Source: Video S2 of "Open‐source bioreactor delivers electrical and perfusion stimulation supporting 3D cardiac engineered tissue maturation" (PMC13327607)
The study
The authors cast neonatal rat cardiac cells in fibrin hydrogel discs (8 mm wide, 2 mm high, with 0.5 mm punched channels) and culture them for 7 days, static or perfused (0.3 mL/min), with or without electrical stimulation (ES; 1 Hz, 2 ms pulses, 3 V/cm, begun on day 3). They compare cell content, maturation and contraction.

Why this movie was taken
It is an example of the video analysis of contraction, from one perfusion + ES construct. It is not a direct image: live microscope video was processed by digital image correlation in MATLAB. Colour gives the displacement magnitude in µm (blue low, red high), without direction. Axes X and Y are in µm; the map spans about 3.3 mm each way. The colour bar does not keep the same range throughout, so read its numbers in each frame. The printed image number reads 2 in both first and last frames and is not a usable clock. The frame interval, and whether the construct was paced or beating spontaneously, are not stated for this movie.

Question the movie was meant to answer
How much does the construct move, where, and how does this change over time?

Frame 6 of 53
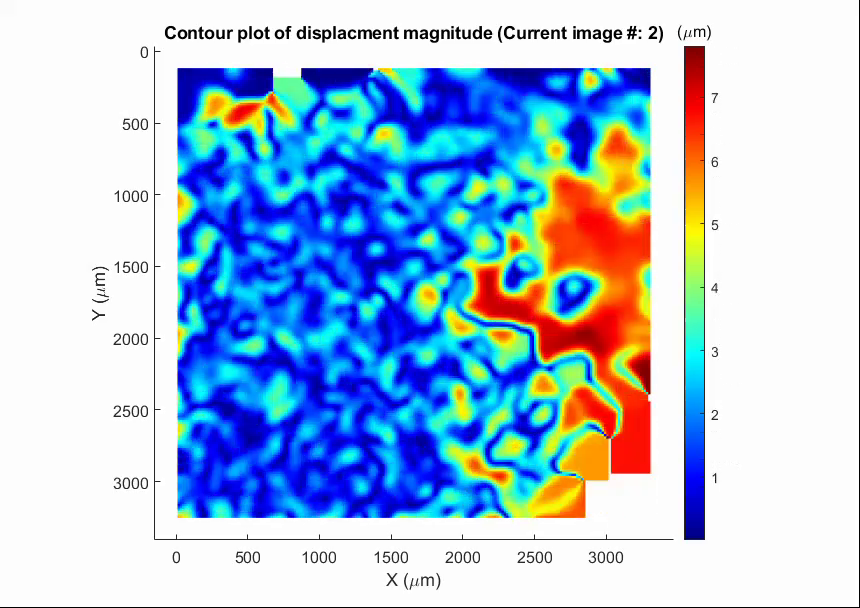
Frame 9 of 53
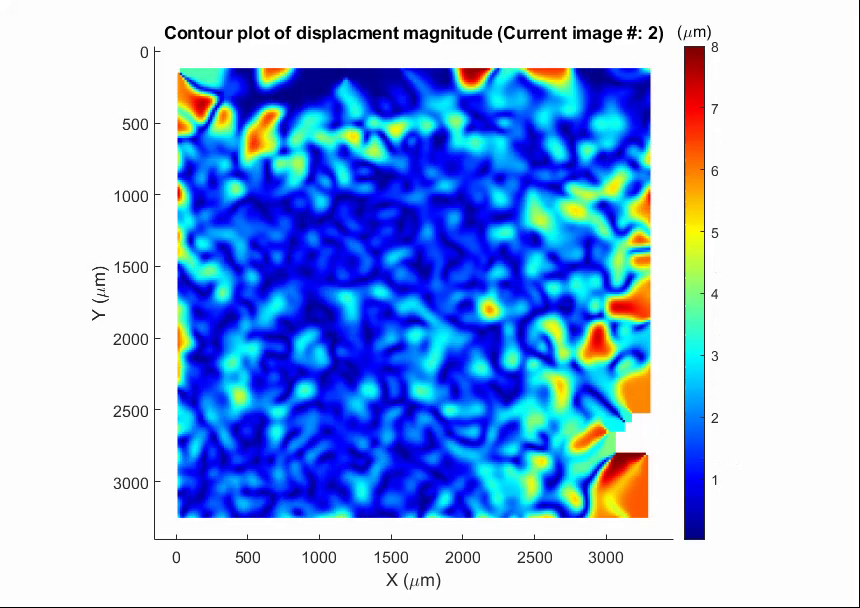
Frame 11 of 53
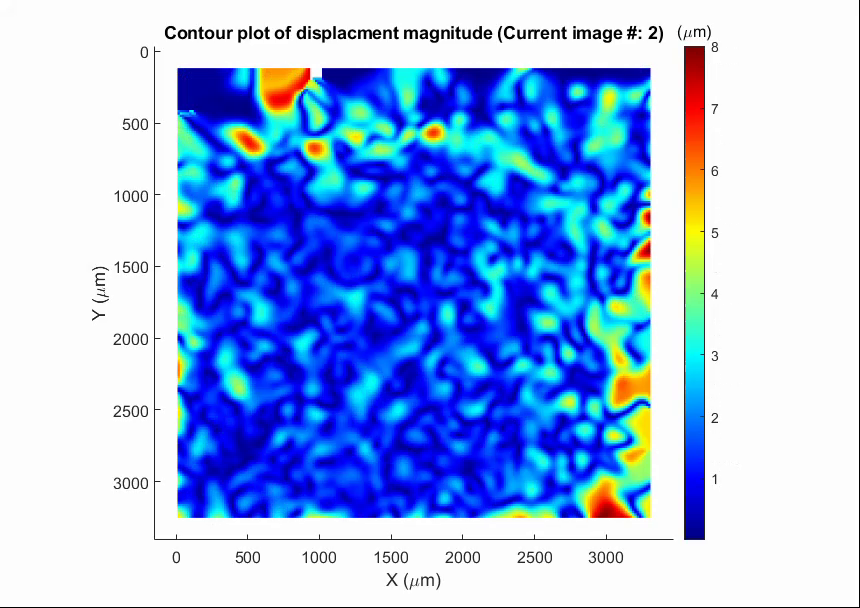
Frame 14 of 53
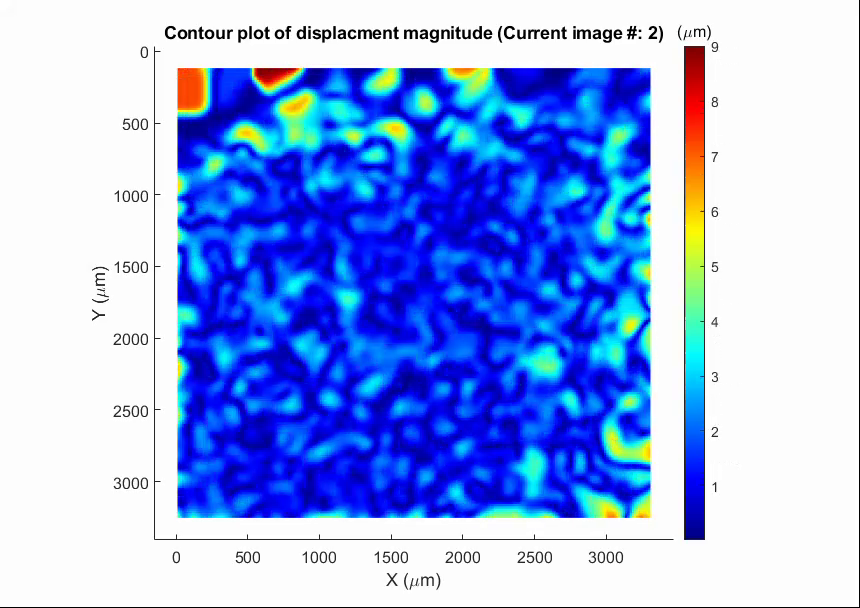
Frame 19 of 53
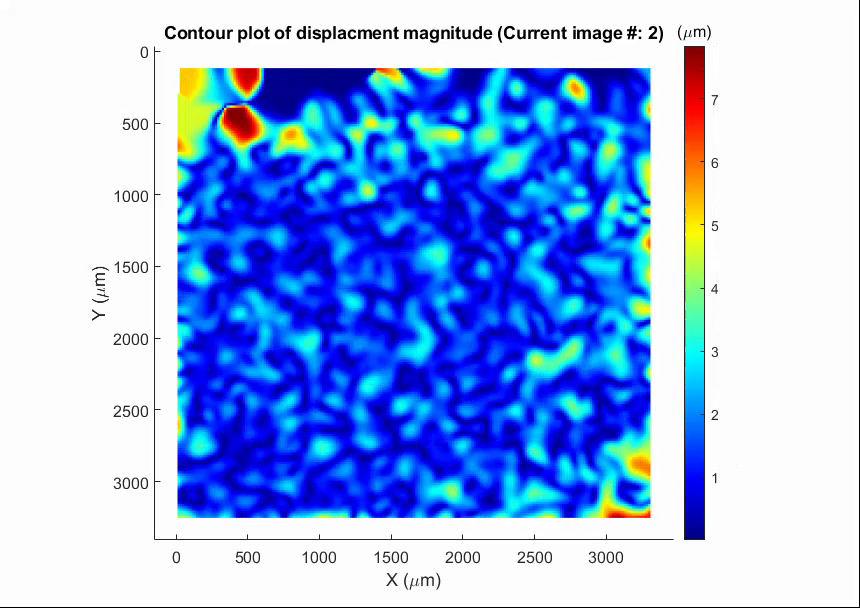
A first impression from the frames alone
Failed tracking gives a false resting baseline that would look like an ordinary contraction curve if averaged. Seen: coherent tissue reads up to about 9 µm, and the frame maxima, including isolated false blocks, stay between about 6.5 and 9 µm whenever the tissue has moved. Tissue lost beyond that reads only about 0-3 µm. Inference: the matching probably has a search limit near 9 µm, and smoothing of random vectors or a stationary image pattern pulls failed matches toward zero. A map-averaged trace would therefore rise for a few frames and fall to a low baseline, imitating a twitch while missing the full excursion. It would also dip at frame 30, in mid-contraction. Amplitude and relaxation time taken from it would be wrong, and strongly moving constructs would be understated most, which could matter when comparing culture conditions.

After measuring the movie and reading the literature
Lost tracking masquerades as resting heart tissue
In this one map of a beating heart-tissue disc, the quiet blue phase is most likely not tissue near its reference position but tissue that moved too far for the tracker, so an averaged curve would look like a normal beat while missing part of the movement.

The deciding test, re-tracking the raw video behind S2, could not be run because that video is not supplied. What follows rests on the map itself and on a simulation with another movie.

A beating disc should lie still between beats. A displacement map shows this faithfully only if it is referred to rest and can follow the whole movement. S2 most likely fails on both counts.

The first reader's description holds across both beats. The interior reads 4.9-5.6 µm in frames 2-5, about 1.5 µm through the still phase, dips to 1.05 µm at frame 30, and returns to 4.8-6.0 µm. Plotted, this resembles two twitches with a notch.

The low phase is unlikely to be true nearness to the reference. At frame 30, where displacement is truly small, the map is smooth; the still phase is mottled. A third to nearly half of the interior drops from above 5 to below 3 µm in one frame. The mottling partly repeats between frames, as false matches to an almost unchanging image would, although it drifts (correlation 0.21-0.78). Frame 2 is already 5 µm from frame 1, so the reference was taken while the tissue moved.

The limit is inferred. No S2 frame passes 9.17 µm, though only 3 of 52 reach it; four pixels on both axes would be 9.19 µm at 4x and 18.38 µm at 2x. Fig. 6d's Max lines stop near 18.4 µm in all four groups, with dips.

In S1, a simulated 4-pixel tracker with a mid-beat reference reads 4.6-7.6 µm just after the reference and 2.2 µm at rest, where wide-search matching gives about 35 µm. Not everything fits: unsmoothed simulated medians are zero, unlike S2; a peak reference gives a similar rest value; and the resting-reference control is weak because the footage is almost frozen there.

The false rest phase appears in 1 of 3 movies. S3 looks properly rested between beats; by eye it loses the upper-left tissue at peak, but my orientation measure did not settle this.

The paper plots the ceiling but, in the passages read, does not discuss it. That reference choice matters is known (PMC6895104, PMC5805275).

Verdict: observation confirmed, interpretation supported for this movie, an analysis artefact. Whether published amplitudes are compressed is untested beyond one edge crop, where 5 of 5 author dots move 55-79 µm; Fig. 6d's 9.5-9.8 µm peak suggests much of the disc may be tracked. Re-running the raw videos with a resting reference, a wider search and a correlation cut-off would settle it.

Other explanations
1. Resting tissue really lies 0-3 µm from the reference: against, frame 30 is smooth at 1 µm, and a third to half of the interior drops by more than 2 µm in one frame. About 4%.
2. Focus or texture change at rest decorrelates the image: a contributor cannot be excluded for S2. In S1, large-template correlation stays 0.85-0.93 in the moving images, but small-template correlation fails at about 20-27% of points far from the reference, against 50-60% beyond the limit. About 6% as main cause.
3. Low contrast or background: fits the top strip, not the interior, which tracks in frames 2-4 and 30-33. Under 2%.
4. Display rescaling: excluded, values were decoded frame by frame.

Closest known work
Nearest, opened: PMC6895104, Adaptive Reference DIC for beating cardiomyocytes. Same: a fixed reference is unsuitable for spontaneously beating tissue, and a reference without visible contraction is needed. Differs: its problem is error build-up from small frame shifts.
Opened: PMC5805275, MUSCLEMOTION, automated reference selection; measures pixel intensity, not displacement.
Abstract only: PMC10146399, DIC fails when displacement exceeds the search domain, structural testing; PMC10541346, decorrelation in large deformation.
What is left as new: only that, in this published example, the two known problems combine into a false rest phase. That is a note on one video, not a new principle. Reference 18 of the source, which describes the script, was not found.

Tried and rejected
Whole-field motion from the S1 thumbnail: it does not move. S3 arrow lengths: not used, possibly auto-scaled. S3 orientation grid: does not support the visual reading cleanly; upper-left values are lower than the right side at peak but are similar or lower again across the centre in quiet frames, where arrows are tiny. S1 beats as repeats: rejected, the clip plays one contraction forward then reversed and loops (mirror difference 0.79-0.94 against 1.3-4.3 between successive images). Peak reference in S1: also gives about 2 µm at rest, so the simulation alone does not fix the phase of the S2 reference. A check crashed and was rerun as a check.

